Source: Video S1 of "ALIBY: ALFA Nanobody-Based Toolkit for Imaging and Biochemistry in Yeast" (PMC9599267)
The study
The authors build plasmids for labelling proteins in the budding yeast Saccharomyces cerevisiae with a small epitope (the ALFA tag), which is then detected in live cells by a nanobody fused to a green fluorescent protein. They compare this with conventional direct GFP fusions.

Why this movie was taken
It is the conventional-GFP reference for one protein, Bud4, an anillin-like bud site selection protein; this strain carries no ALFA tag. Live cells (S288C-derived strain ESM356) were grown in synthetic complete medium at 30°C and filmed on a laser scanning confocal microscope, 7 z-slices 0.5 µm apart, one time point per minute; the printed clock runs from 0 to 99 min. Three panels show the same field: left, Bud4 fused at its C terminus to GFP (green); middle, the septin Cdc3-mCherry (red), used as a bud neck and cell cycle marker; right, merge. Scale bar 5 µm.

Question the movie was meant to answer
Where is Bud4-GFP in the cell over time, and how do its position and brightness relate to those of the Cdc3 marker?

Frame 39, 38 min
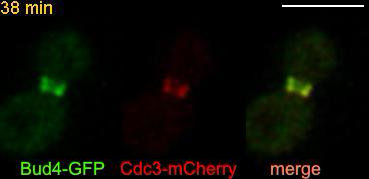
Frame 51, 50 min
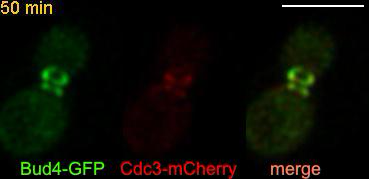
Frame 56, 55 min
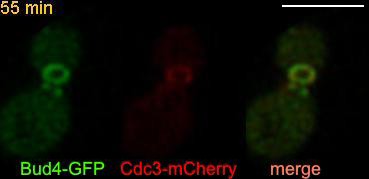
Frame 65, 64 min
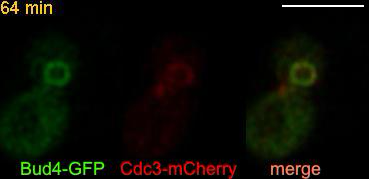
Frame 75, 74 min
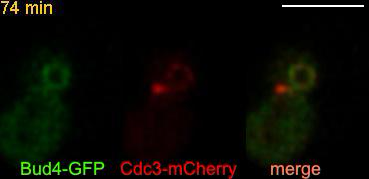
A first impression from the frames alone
A Bud4-free Cdc3 streak marks the next bud side before the daughter has swung away. Seen: from 45 min a weak Cdc3 streak follows the mother's shoulder while the two old rings still lie stacked. It weakens after about 52 min, returns from 58 min, becomes a patch by 61-64 min on the same side, and strengthens there by 74 min. Established: axial haploid mothers assemble new septins next to the old ring early in G1. Inference: the side may be chosen before visible cell separation, and septins may first spread along the cortex as a streak before being focused into a patch. The long faint phase (almost 30 min before strong build-up) and the lack of Bud4 in it are not explained by the background. Fading between the two episodes means continuity is not proven.

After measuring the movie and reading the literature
A faint early septin flare on one side
In one dividing yeast mother cell, a faint smear of septin appears for a few minutes on the side of the neck where the next bud will later form, but only one of four other cells tested showed a similar flare, and there it did not match the later site.

The tests that would settle this cannot be run: there is no Cdc42 reporter, no membrane marker, no z-slices and one cell per strain. Among the tests that could be run, prediction of the bud side came out mixed, 1 of 2.

A haploid yeast mother normally puts its next bud beside the last one, and septins mark the spot. The first reader saw a faint Cdc3 smear on that side well before the new patch. It is present in this cell. Along the mother's cortex, Cdc3 beside the neck jumps at 45 min (z = 7.0), flickers to 52 min, is at baseline at 53-57, and returns from 58, becoming persistent from about 62 and strong by 74 min. The opposite shoulder and distant cortex do not change, and green does not rise there. Window averages show the wedge only from about 45 min, not earlier when the ring was brighter. Simple blur is unlikely. But beyond the immediate neck the first episode is weak (3.8 and 3.4 in two frames), the merge-derived red fades more slowly, and a simpler box beside the ring shows no gap and one green-high frame. The fading is therefore less certain than the flare.

The timing is ordinary. The old collar loses Cdc3 at about 32 min, so the flare follows splitting by 13-20 min. Kang 2023 reports recruitment beside the old ring within 16 min of splitting in wild-type mothers, at 37C; Okada 2013 reports Cdc42 flashes before cytokinesis and a shapeless septin cloud. The strain is MATa. Septins arriving before the daughter visibly swings away need no new rule. The lack of Bud4 is ordinary too: the later patch is Bud4-poor until about 80-87 min, and the paper's Fig 3a shows such a patch.

Does it repeat? A similar flare occurs in 1 of 4 other testable movies. In Bni5-ALFA, Cdc3 flares left at frames 73-74 (z 6.6 and 5.3; right near -1), about 16 min after its own Cdc3 drop, then vanishes; the Bni5-marked site forms under the centre to right of the neck. That cell turns near frame 79, so the mismatch is not decisive, but it is what the first reader named as refuting. Bud4-ALFA, Bni5-GFP and Myo1-ALFA show none.

My reading: a brief early visit of septins to the cortex (about 50%), with shedding from the remodelling ring the main rival (30%). Seen: a one-sided flare in this cell. Untested: its cause, any link to the later patch, early choice of side, and focusing of a streak into a patch. Left as new beyond Kang 2023: at most a fading early flare, in one or two cells.

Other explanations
(1) Septins flaring or shed from the mother-side ring as it remodels, side by chance, later patch independent (about 30%). For: touches the ring; S4 recurrence at a similar delay on the wrong side. Against: no Bud4 in the cortex measurement although the ring is Bud4-rich; untested otherwise. (2) Ring blur, deconvolution, projection or tilt (about 13%). For: 3D deconvolution and maximum projection, compression, tilt at about 49-50 min, near ROI adjoins the ring, one green-high frame at 50 min in the box test. Against: absent when the ring was brighter, one-sided, starts before the tilt, seen in merge minus green. (3) An unrelated or out-of-plane cortical object (about 7%): needs the z-slices.

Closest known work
Nearest: PMC10617600 (Kang 2023; opened): Cdc3-GFP in mothers, new septins beside the old ring in 95% (n=60) of wild-type cells at 30C; recruitment within 16 min of splitting at 37C, soon after first-wave Cdc42-GTP. Same place, similar timing. What would be left as new is only an early flare that fades before the lasting patch, seen in one cell. PMC3730058 (Okada 2013; passages opened): Cdc42-GTP flashes before cytokinesis, septin cloud then ring, septins 14-16 min before bud emergence; relocating septins ('chasing') under latrunculin. Differs: untreated cell here. PMC7328677 (review; passages opened): stepwise septin assembly with biphasic Cdc42, first step may set the axis; septin 'clouds' drawn in its model. PMC8656427 (review; passages opened): nascent ring axial to the old site. PMC3582507 (Gps1; search abstract only): premature Cdc42 activation inhibited at the neck, new site after separation.

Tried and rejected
Block-wise ellipse fits failed after about 60 min when the new bud appeared; a fixed ellipse was used. Raw merge red was rejected because it carries green luma. The lower-edge box jumps when the rings separate: S2 spikes at frames 64 and 74-75 appear in green too and are box jumps; in the main movie it shows no 53-57 min gap. It does find the visible S4 flare. S5 correction: my first report said it ends too early; its Cdc3 drop is near frame 15 and it runs to frame 46, so it covers the window, with left z at most 1.0 at frames 29-46 (one right value of 2.2 at frame 45), although its baseline (frames 5-30) overlaps the start of the window. S3 splitting is not sharp; frames 69-79 gave at most 1.3. S2 in the equivalent window (frames 43-50) gave at most 1.2. Identity of the Fig 3a cell was judged by eye.

